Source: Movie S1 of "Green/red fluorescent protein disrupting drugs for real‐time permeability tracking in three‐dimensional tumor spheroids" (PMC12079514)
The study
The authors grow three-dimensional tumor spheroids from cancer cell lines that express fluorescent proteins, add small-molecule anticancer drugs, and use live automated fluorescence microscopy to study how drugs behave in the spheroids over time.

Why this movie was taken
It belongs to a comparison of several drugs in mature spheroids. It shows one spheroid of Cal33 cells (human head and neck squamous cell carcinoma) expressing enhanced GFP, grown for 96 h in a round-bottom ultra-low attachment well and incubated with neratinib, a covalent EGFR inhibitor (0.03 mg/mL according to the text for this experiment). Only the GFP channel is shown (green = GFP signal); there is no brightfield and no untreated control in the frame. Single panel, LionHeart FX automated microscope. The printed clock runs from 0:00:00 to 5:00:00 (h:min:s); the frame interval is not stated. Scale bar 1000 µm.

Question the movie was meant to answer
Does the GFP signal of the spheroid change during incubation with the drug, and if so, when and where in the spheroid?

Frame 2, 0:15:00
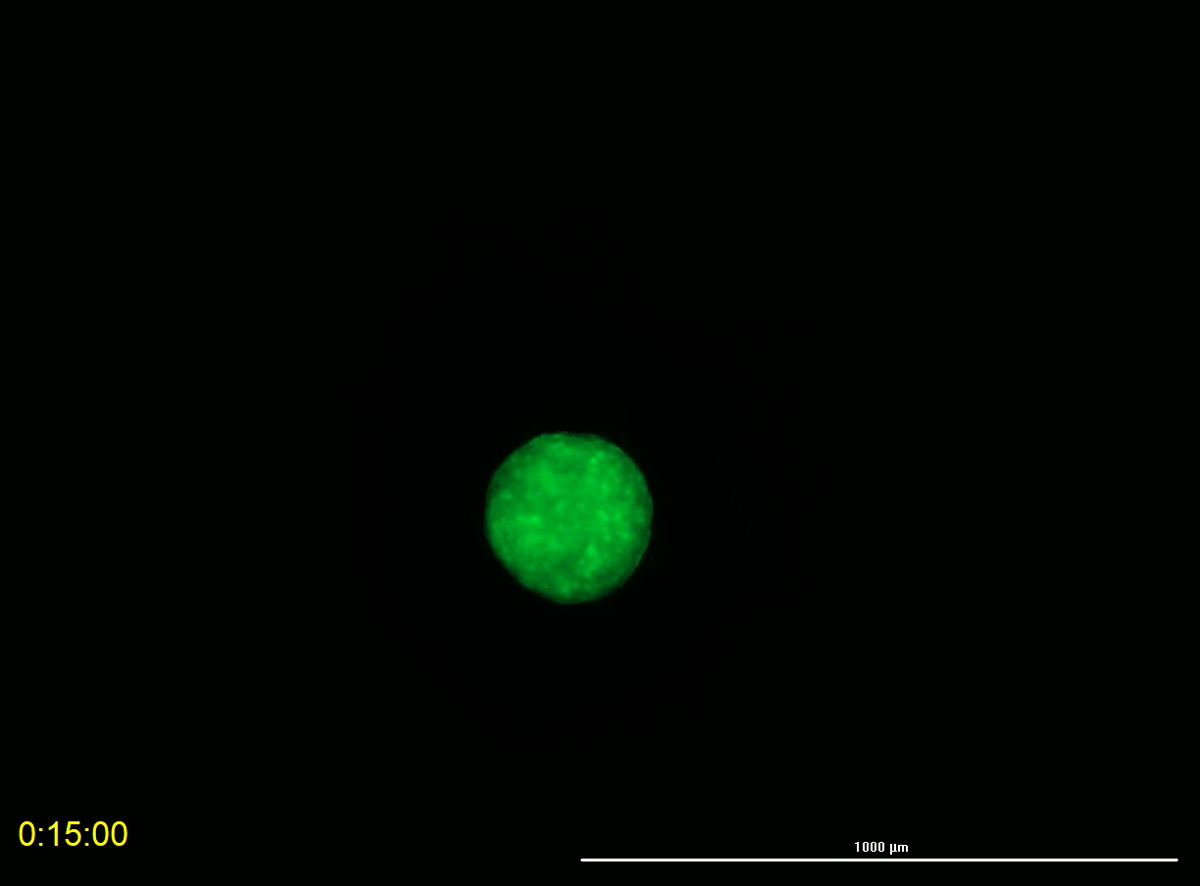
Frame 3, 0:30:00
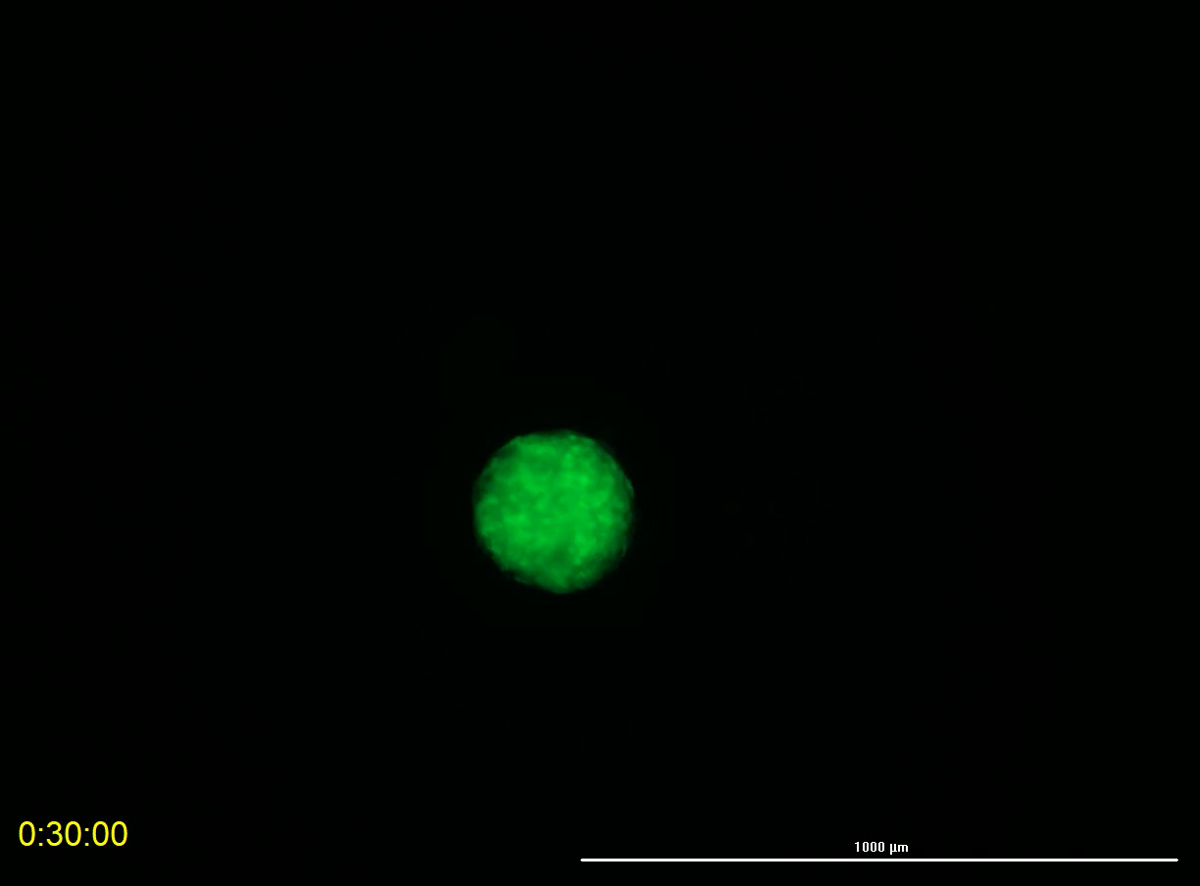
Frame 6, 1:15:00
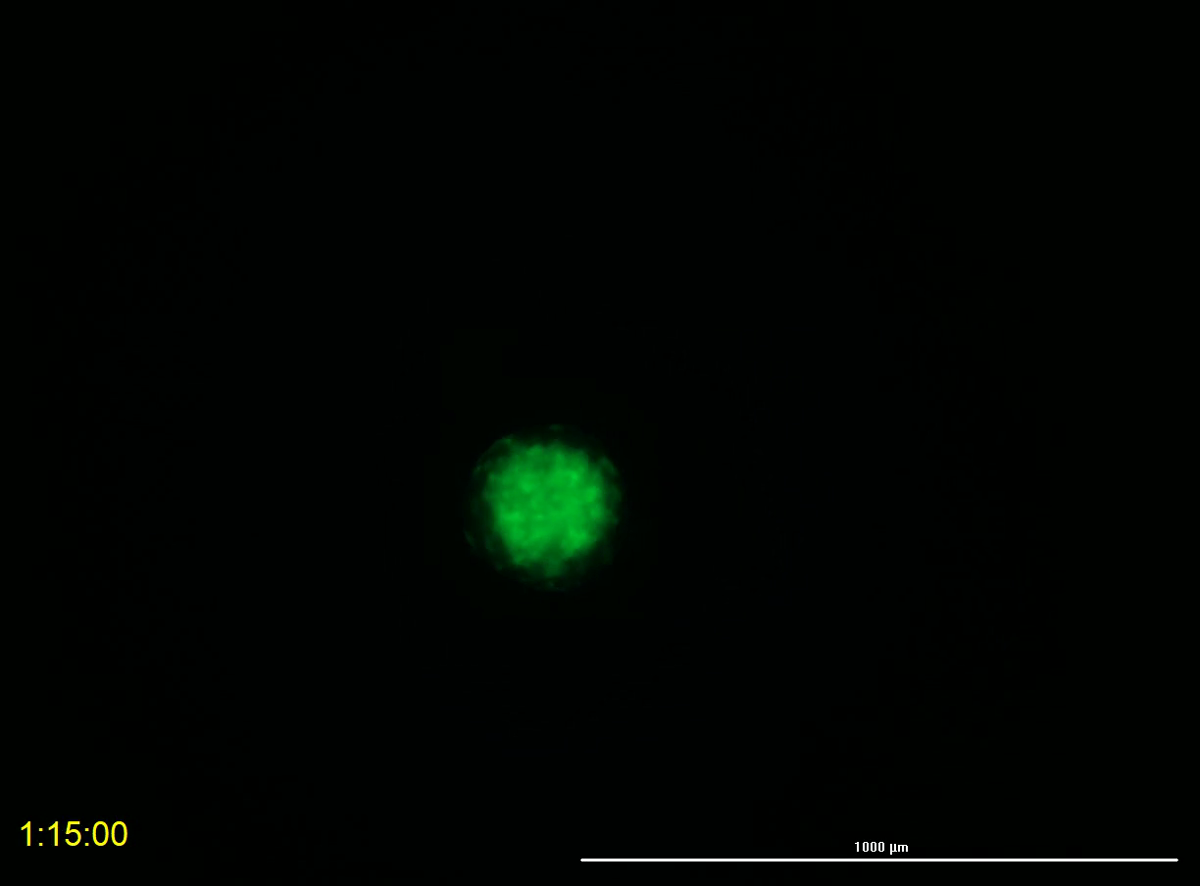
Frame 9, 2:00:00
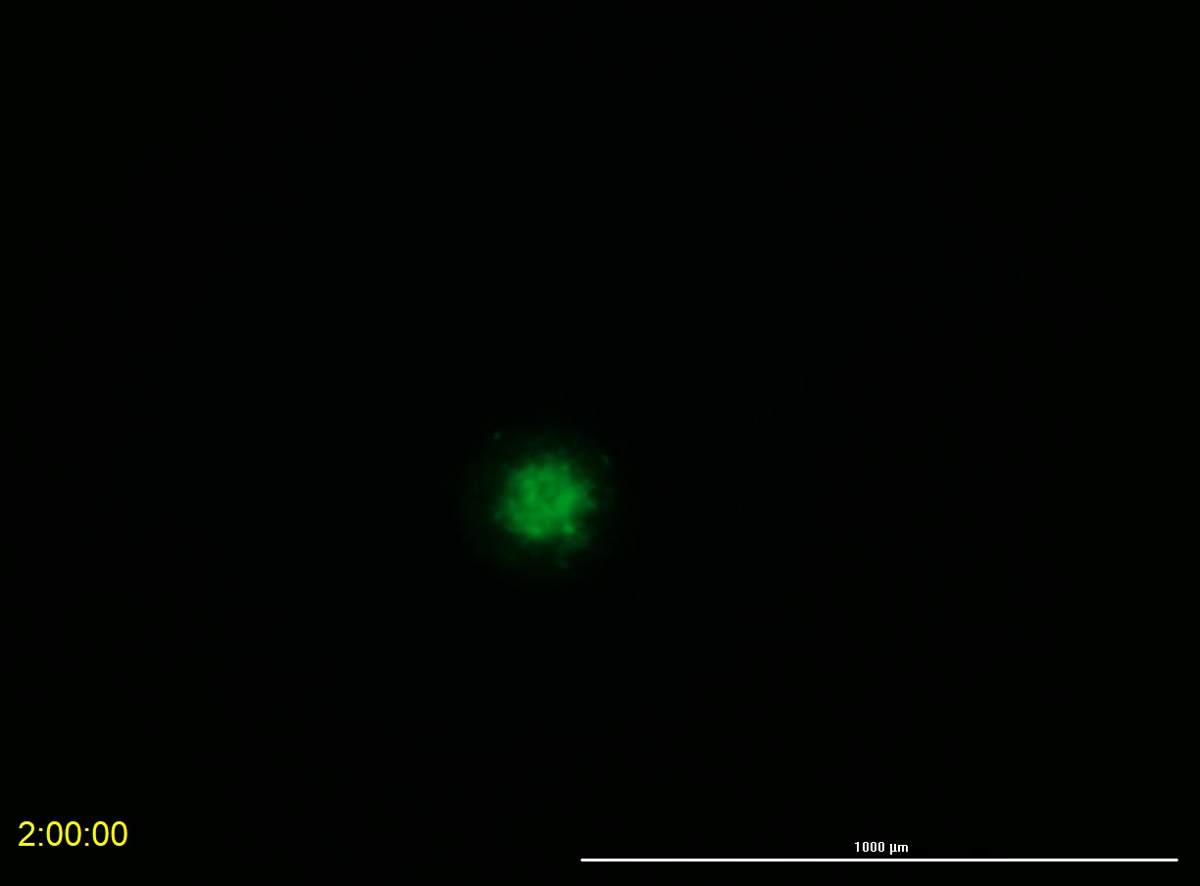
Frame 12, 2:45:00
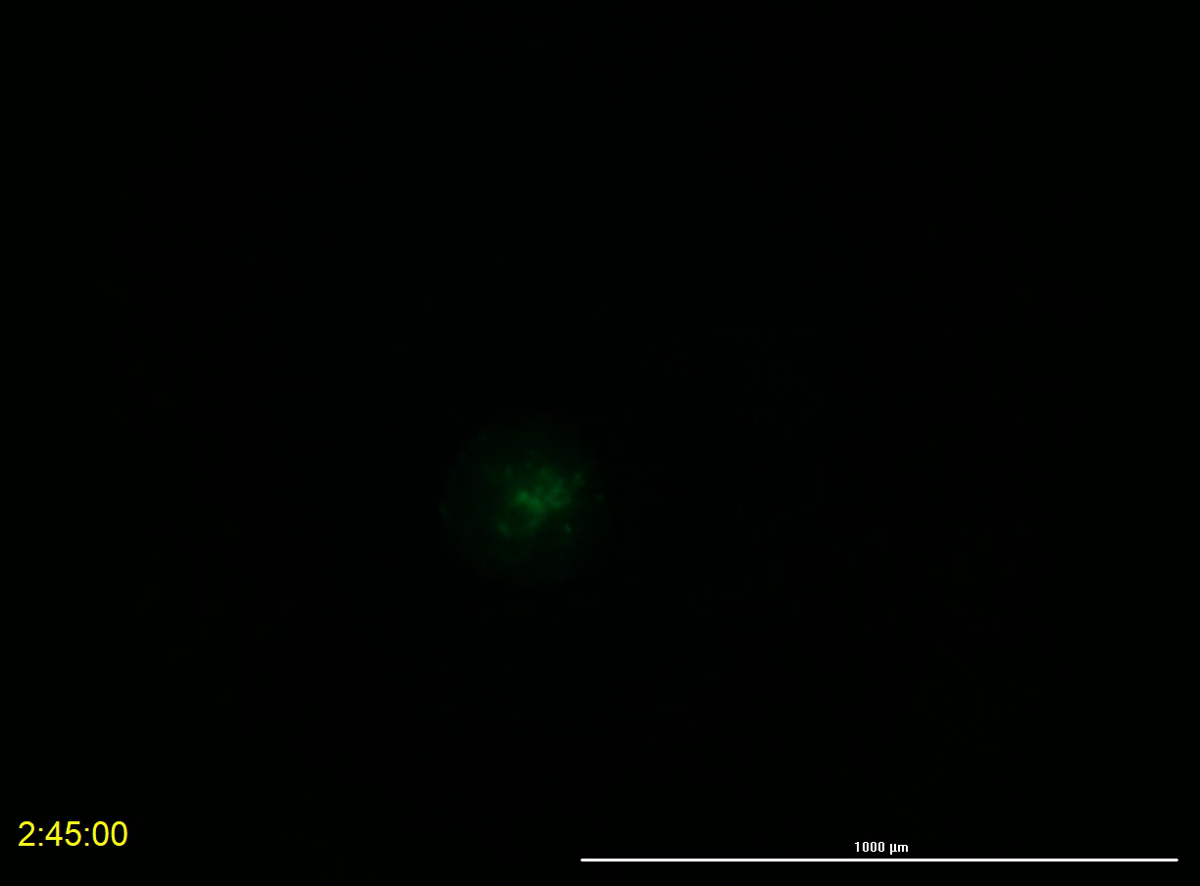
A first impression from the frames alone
The loss front advances in nearly equal radial steps, unlike an ideal diffusion-and-binding front. Seen: the bright diameter falls from about 272 to 210 to 150 µm at 0:30, 1:15 and 2:00, so the radius drops about 31 and then 30 µm in equal times, roughly 0.7 µm/min, then more slowly to about 125 µm at 2:30. Established: if drug must diffuse through an inert emptied shell and saturate fixed binding sites in a sphere (ideal shrinking core), the second step should be shorter than the first. My estimate, fitted to the first step, leaves a radius near 90 µm at 2:00, against 75 µm seen. Inference: killing kinetics, a shell that becomes more permeable as it dies, or damage passed between neighbouring cells could set the pace. A relay is speculative, and three radii do not fix a law.

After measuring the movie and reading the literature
Drug dims one spheroid inward at steady speed
In one spheroid treated with neratinib, green fluorescence is lost from the rim inwards at a nearly constant 0.6 µm per minute, and ordinary diffusion with drug capture can roughly give this pace, so the movie does not call for a cell-to-cell relay.

Seen in one spheroid: neratinib abolishes GFP in the Cal33 spheroid from the rim inwards. At half of core brightness, in every frame from 0:30 to 2:30, the bright radius falls from 121 to about 50 µm at 0.59 µm/min, within 1 µm of a straight line. The 45-minute steps are 24 and 29 µm. Fixed grey thresholds instead show acceleration, partly because the core dims, so 'equal steps' holds for core-normalised thresholds only. The second step is never the shorter. The first reader's slowing at 2:30 appears only at low relative thresholds. Brightfield keeps the spheroid at 138-145 µm and the centre stays bright while the rim is lost, so neither shrinkage nor uniform bleaching makes the front.

The steady pace did not repeat: in the one independent neratinib movie opened, S7 with another cell line, the red signal recedes after about two hours and unevenly. Both Cal33 movies with other drugs fade without a receding front. That suggests, from one spheroid per drug, that the front reflects neratinib rather than dying Cal33 cells in general.

The cause is untested. An ideal shrinking core started at clock 0 misses by 5-8 µm, or 2-3 µm with free start time, so the first reader's contrast holds for that narrow model. It is not the fair null: one surface-resistance term brings the fit to 1.0-1.3 µm, and a numerical diffusion, capture and GFP-loss model gives steps of 24 and 24 µm without it. Against my reading, the numerical fits remain at 2.3-3.0 µm, the best one needs per-cell loss faster than the monolayer data in Fig. 2b, the simulated core dims too early, and my numerical control lagged the analytic solution. I use the models only to show that ordinary transport can produce equal steps, and have lowered my confidence to about 75%.

Of the first reader's three ideas, finite loss kinetics have support in the monolayers; a more permeable shell is open but not needed; a relay has no support here and cannot be tested without washout.

The paper names the shrinking ring and plots radial profiles at four times, n = 2. In the passages read I found no speed or transport fit. The images of supplementary Fig. S5 could not be seen, only its legend. The nearest outside paper opened, PMC3031536, follows an immunotoxin into spheroids without a constant-speed front in the passages read. What remains new is a kinetic detail in one spheroid of a phenomenon the authors already report.

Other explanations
1. Ideal shrinking core alone. For: inward, sharp rim. Against: misfit above and second step never shorter. About 5%; the unknown drug-addition time relative to clock 0 softens the rejection.
2. Diffusion without capture: best rms 5.6 µm, decelerating steps 27/20 µm (7.8 µm). Disfavoured.
3. Shell grows more permeable as it dies. For: neratinib is cytotoxic to Cal33 in 2D at 5 h (Fig. 2c); would offset slowing. Against: not measured, not required. Open, about 10%.
4. Relay between cells. For: would give constant speed. Against, weakly: not required; the S7 front is uneven; 2 of 2 other-drug Cal33 movies show no front, though those drugs may simply not trigger a relay. Untested without washout. About 2%.
5. Linearity mainly set by optics or threshold. For: fixed thresholds accelerate; 4X widefield projection; core brightness does not follow my thin-sample model. Against: agreement across relative levels 0.3-0.7. About 8%. The front itself is real.
6. Bleaching or shrinkage: shrinkage excluded by brightfield; uniform bleaching contradicted by the retained centre.

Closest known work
PMC12079514 (source, opened) is the nearest: same drug and spheroid type, the shrinking ring and hourly radial profiles. Left as new: only the pace between 0:30 and 2:30 in one spheroid, and the comparison with transport models.
PMC3031536 (opened in passages): fluorescent immunotoxin SS1P, time course in mesothelioma spheroids, limited penetration after 4 h. Same question; differs in drug size, confocal imaging and tight-junction barrier; no constant-speed front in the passages read.
Not opened, search results only: PMC8895951 and PMC12071152 (binding-site barrier for trastuzumab); PMC3407510 (penetration and cellular packing density).
Shrinking-core kinetics with surface resistance are textbook chemical engineering (established knowledge, not checked here).

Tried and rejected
Fixed grey thresholds: accelerating front as the core dims. Ideal shrinking core and diffusion without capture: poorer fits. Diffusion + surface resistance without capture: 4.6 µm. Spheroid shrinkage and uniform bleaching. S7 as a replicate of the steady pace: failed, lag and uneven steps. Scripts that failed or returned nothing: checks. Nine searches gave no constant-speed drug front in a spheroid among the titles and openings.

